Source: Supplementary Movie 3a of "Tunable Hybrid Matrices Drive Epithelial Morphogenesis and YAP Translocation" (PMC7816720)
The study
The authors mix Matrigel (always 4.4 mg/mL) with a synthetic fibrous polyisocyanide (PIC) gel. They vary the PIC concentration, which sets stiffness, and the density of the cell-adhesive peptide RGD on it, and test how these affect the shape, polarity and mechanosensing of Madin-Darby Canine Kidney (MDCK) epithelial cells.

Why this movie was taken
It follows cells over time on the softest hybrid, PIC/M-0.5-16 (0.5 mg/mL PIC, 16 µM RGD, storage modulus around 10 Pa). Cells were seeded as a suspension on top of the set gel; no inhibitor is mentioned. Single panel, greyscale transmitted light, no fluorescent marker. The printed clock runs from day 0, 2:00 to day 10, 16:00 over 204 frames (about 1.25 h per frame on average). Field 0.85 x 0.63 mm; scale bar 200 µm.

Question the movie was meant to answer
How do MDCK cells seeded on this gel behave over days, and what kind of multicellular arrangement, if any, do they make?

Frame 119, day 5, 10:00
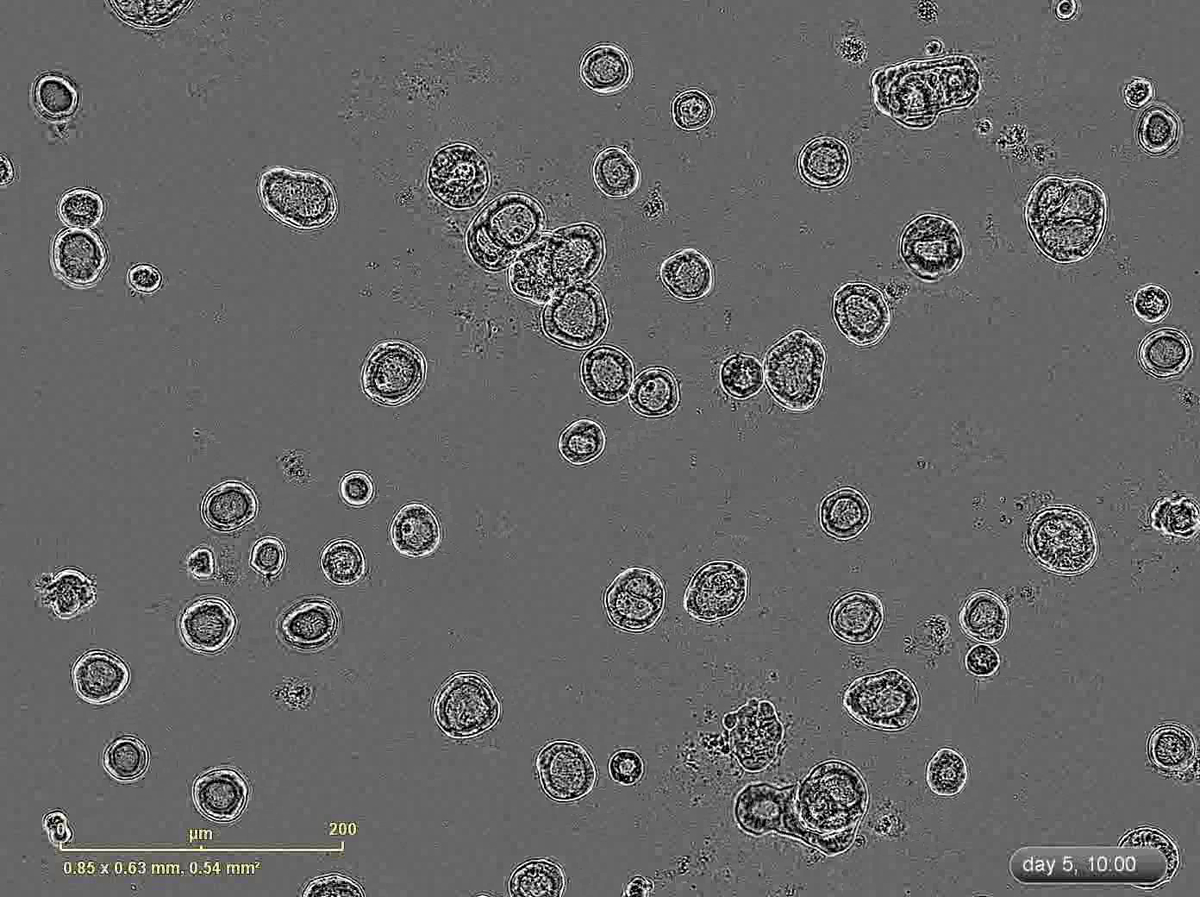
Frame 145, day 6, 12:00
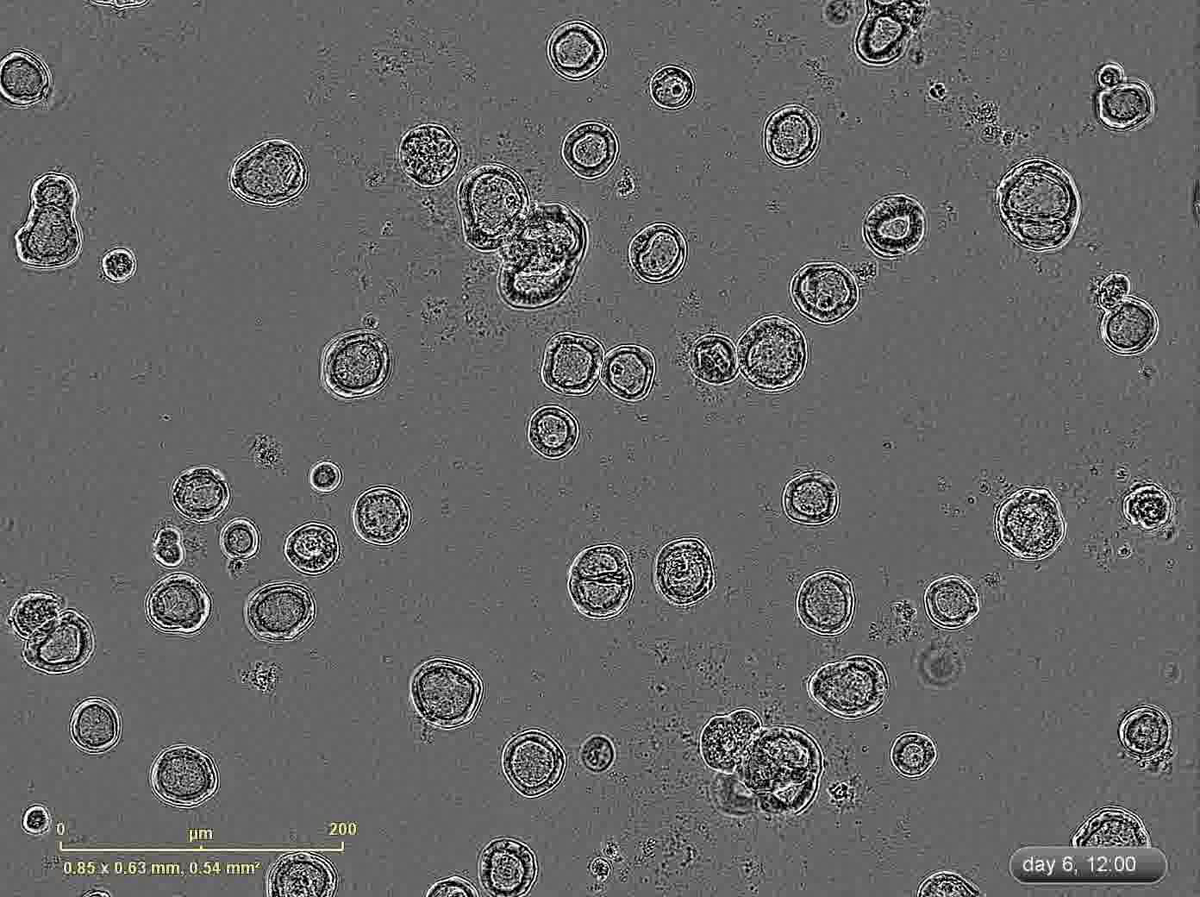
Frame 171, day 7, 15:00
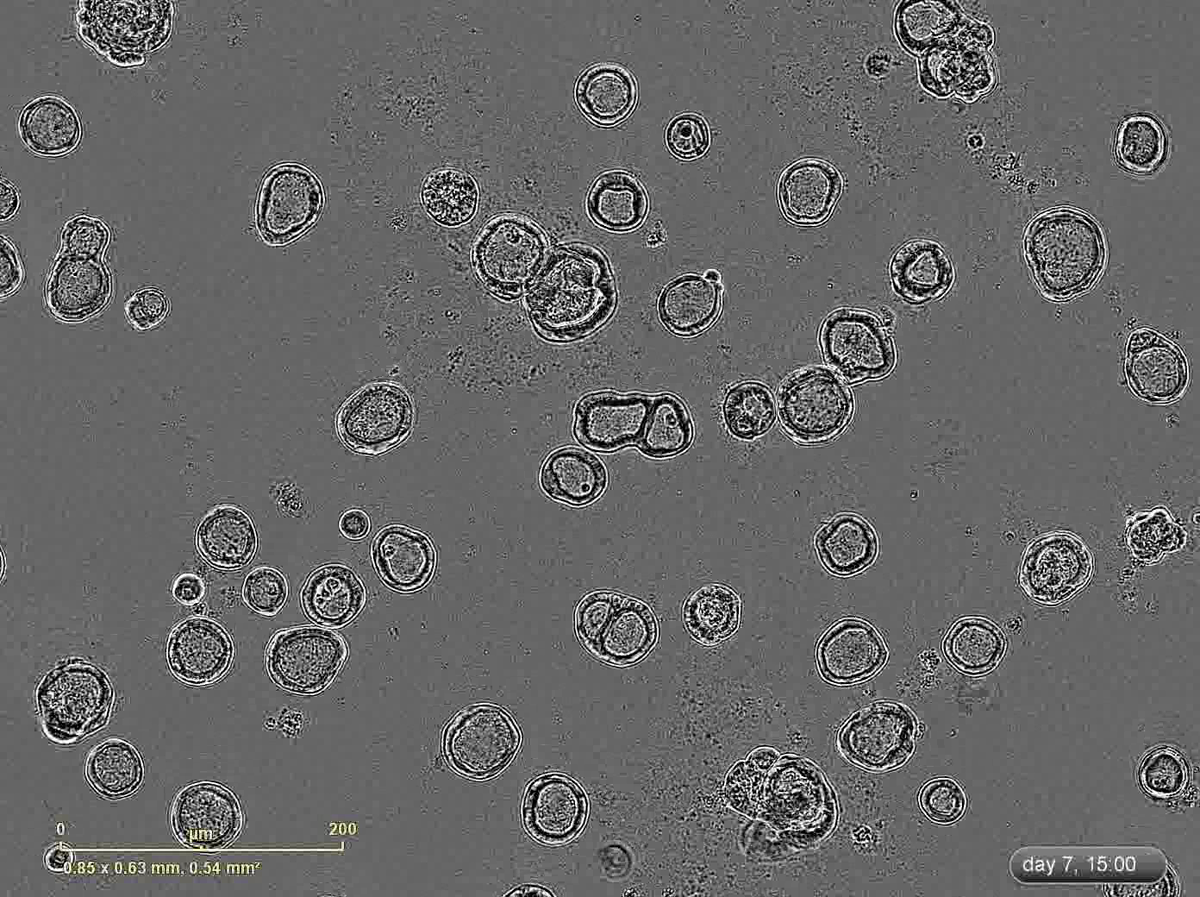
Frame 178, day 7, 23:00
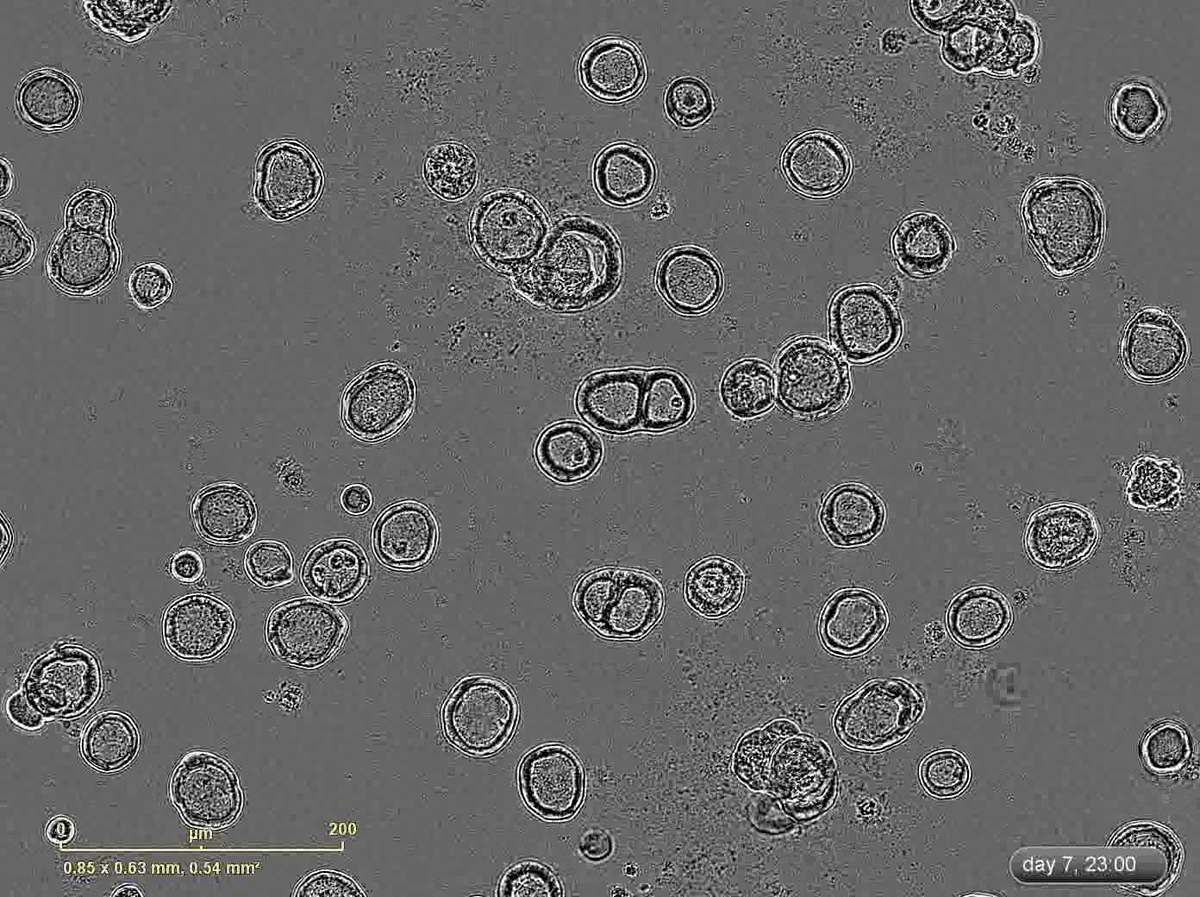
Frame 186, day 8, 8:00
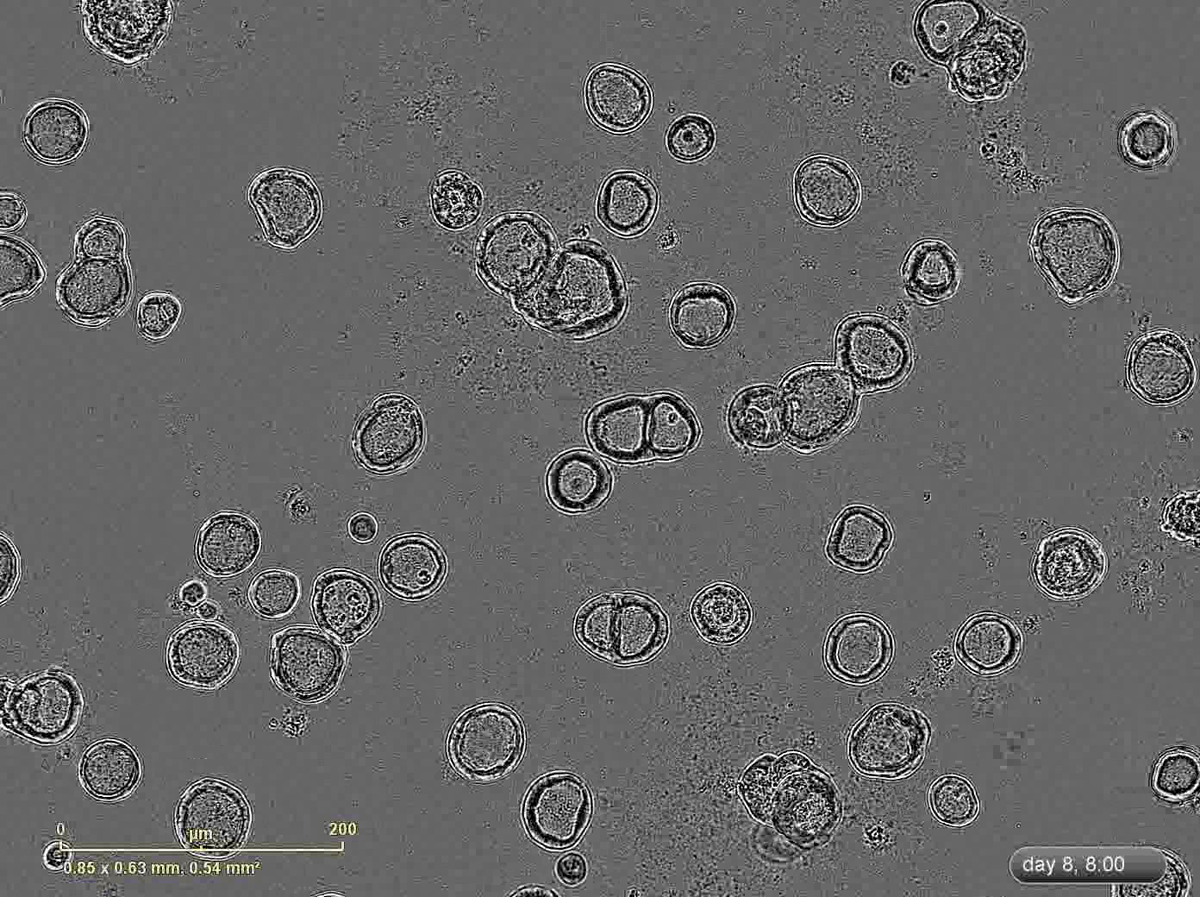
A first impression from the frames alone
A cyst that loses its smooth outline becomes the connector that pulls smooth cysts together. Frames: the small subdivided cyst sits beside a larger smooth cyst for days. It becomes a granular lobed mass by about frame 194, touching both the larger cyst and the central fused cyst. By frame 198 it is no longer a discrete body, and the two smooth cysts have closed most of the gap between them (roughly 50 µm from the contact sheets). By frame 204 they form one multicompartment body. Knowledge: E-cadherin junctions and actomyosin can draw epithelial aggregates together, and MDCK cells can scatter or change polarity. Inference: a minority of cells in a disordered, adhesive, contractile state may set when orderly cysts coalesce. This differs from passive fusion by surface tension. Dying cells that expose sticky surfaces are the main alternative.

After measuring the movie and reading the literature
Rough cell clumps sometimes bridge merging MDCK cysts
Once in this movie a small irregular cyst touched two smooth hollow cysts and the group collapsed into one mass within about a day, but it had sat beside one of them for days without merging, and other smooth cysts merged with no such go-between.

The tests that would decide whether irregular bodies pull cysts together (ablation, myosin and caspase reporters, many contacts scored blind) cannot be run on one transmitted-light field, and the tests that could be run mostly went against the idea.

MDCK cells on this very soft gel grow into hollow cysts that enlarge for ten days. The main event is real. In the chain right of centre a small subdivided body touches the central fused cyst at frame 194, outlines join by 196, and by 198 the smooth cysts are packed together, closing a gap of roughly 35-50 um. The clock puts this between day 9, 4:00 and 22:00, 12 of those hours in one frame step.

The story attached to it fails on order. The body was already irregular at frame 100, and stayed beside its larger neighbour for some 89 hours before they overlapped. The central cyst came from two smooth cysts that lost their septum between 190 and 191, before the connector reached them. Another smooth pair, touching at frame 60, became one round cyst by 123-140 unaided.

Counting all the contacts I could follow, 3 of 6 irregular-smooth contacts joined within about 5-30 hours, one joined but kept compartments, one was very slow and one never joined. None shows a resolvable common lumen. Of 6 smooth-smooth contacts, 2 became one lumen without a connector. Only 1 of 5 irregular bodies was followed by a clear collapse. This meets part of the first reader's own refutation test and cannot establish a difference in rate.

Pulling is not shown either. One cyst moved 21 um toward the collapse and another 16 um, but a third nearby moved 2 um, one moved 20.5 um away, the mean at 170-300 um was 2.8 um with a spread of 8.9, and a 21 um shift also occurs in a control interval. Some local tension is compatible with this; its source is unknown.

Fig 2 and Fig 6 and the parts of the text and supplement I read describe cyst formation, not merging. Figs 3, 4, 5 and 7 and the supplementary figure images were not opened. The nearest published result I opened is that rough ovarian spheroids coalesce while smooth coated ones do not. Gut organoids fuse in a ROCK-dependent way, and MDCK lumens fuse slowly under pressure.

I judge this ordinary coalescence, with one striking bridged example and no demonstrated role for the bridge.

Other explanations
(a) The irregular body is an active contractile go-between that sets when smooth cysts fuse, ~0.10. FOR: collapse follows the double contact at 194-198; two cysts moved inward. AGAINST: only 1 of 5 irregular bodies was followed by clear collapse; 2 smooth pairs fused without one; ~89-108 h of inactivity; gap already narrowing; no consistent inward field, and one cyst moved 20.5 um away. The needed tests (ablation, myosin reporter) cannot be run here.
(b) Dying, sticky or passively engulfed bodies, ~0.15. FOR: debris around irregular bodies and crumpling at 191-195. AGAINST: the shrinking ball never joined; the connector swelled shortly beforehand. No caspase marker, so untested.
(c) Rough bodies join faster because they lack a sealed outer layer, ~0.10. FOR: 3 of 6 contacts joined fast; precedent in PMC8358442. AGAINST: 1 never and 1 very slow; no basement-membrane marker.
(d) Projection, focus or sampling artefact, ~0.05 for the event as a whole. FOR: blur and overlap at 197-198, 12 h gap. AGAINST: the new arrangement persists over 198-204.

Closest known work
Nearest: PMC8358442 (opened at keyword passages): irregular 'moruloid' ovarian cancer spheroids coalesce, smooth lumen-bearing 'blastuloid' ones do not, linked to a basement-membrane-like coat. Same: rough bodies join readily. Differs: cancer cells in suspension; here smooth cysts also fuse. What is left as new is only that an irregular body lay between two smooth MDCK cysts before one collapse (1 event).
PMC6514079 (opened): hollow chicken gut organoids in Matrigel move, collide and fuse; a ROCK inhibitor prevents fusion. Same: whole hollow bodies merging. Differs: other tissue; no rough/smooth distinction in the passages read.
PMC12238380 (opened at keyword passages): lumens inside MDCK cysts fuse over ~60 h under pressure; resembles the septum loss in the central pair. Differs: lumens within one cyst.
PMC7387529 and PMC8097322 (not opened, abstracts): spheroid and airway organoid fusion.

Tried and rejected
Phase-correlation registration of raw frames was erratic; registration of texture maps worked. Watershed segmentation often split or merged touching cysts, so contacts were scored by eye. Chain extent and Feret length caught neighbours and the crop edge and were discarded, so compaction has no automated length. The inward-displacement test did not give a distance-ordered field. Not possible here: blind exhaustive contact scoring, markers of death, polarity or myosin, ablation.

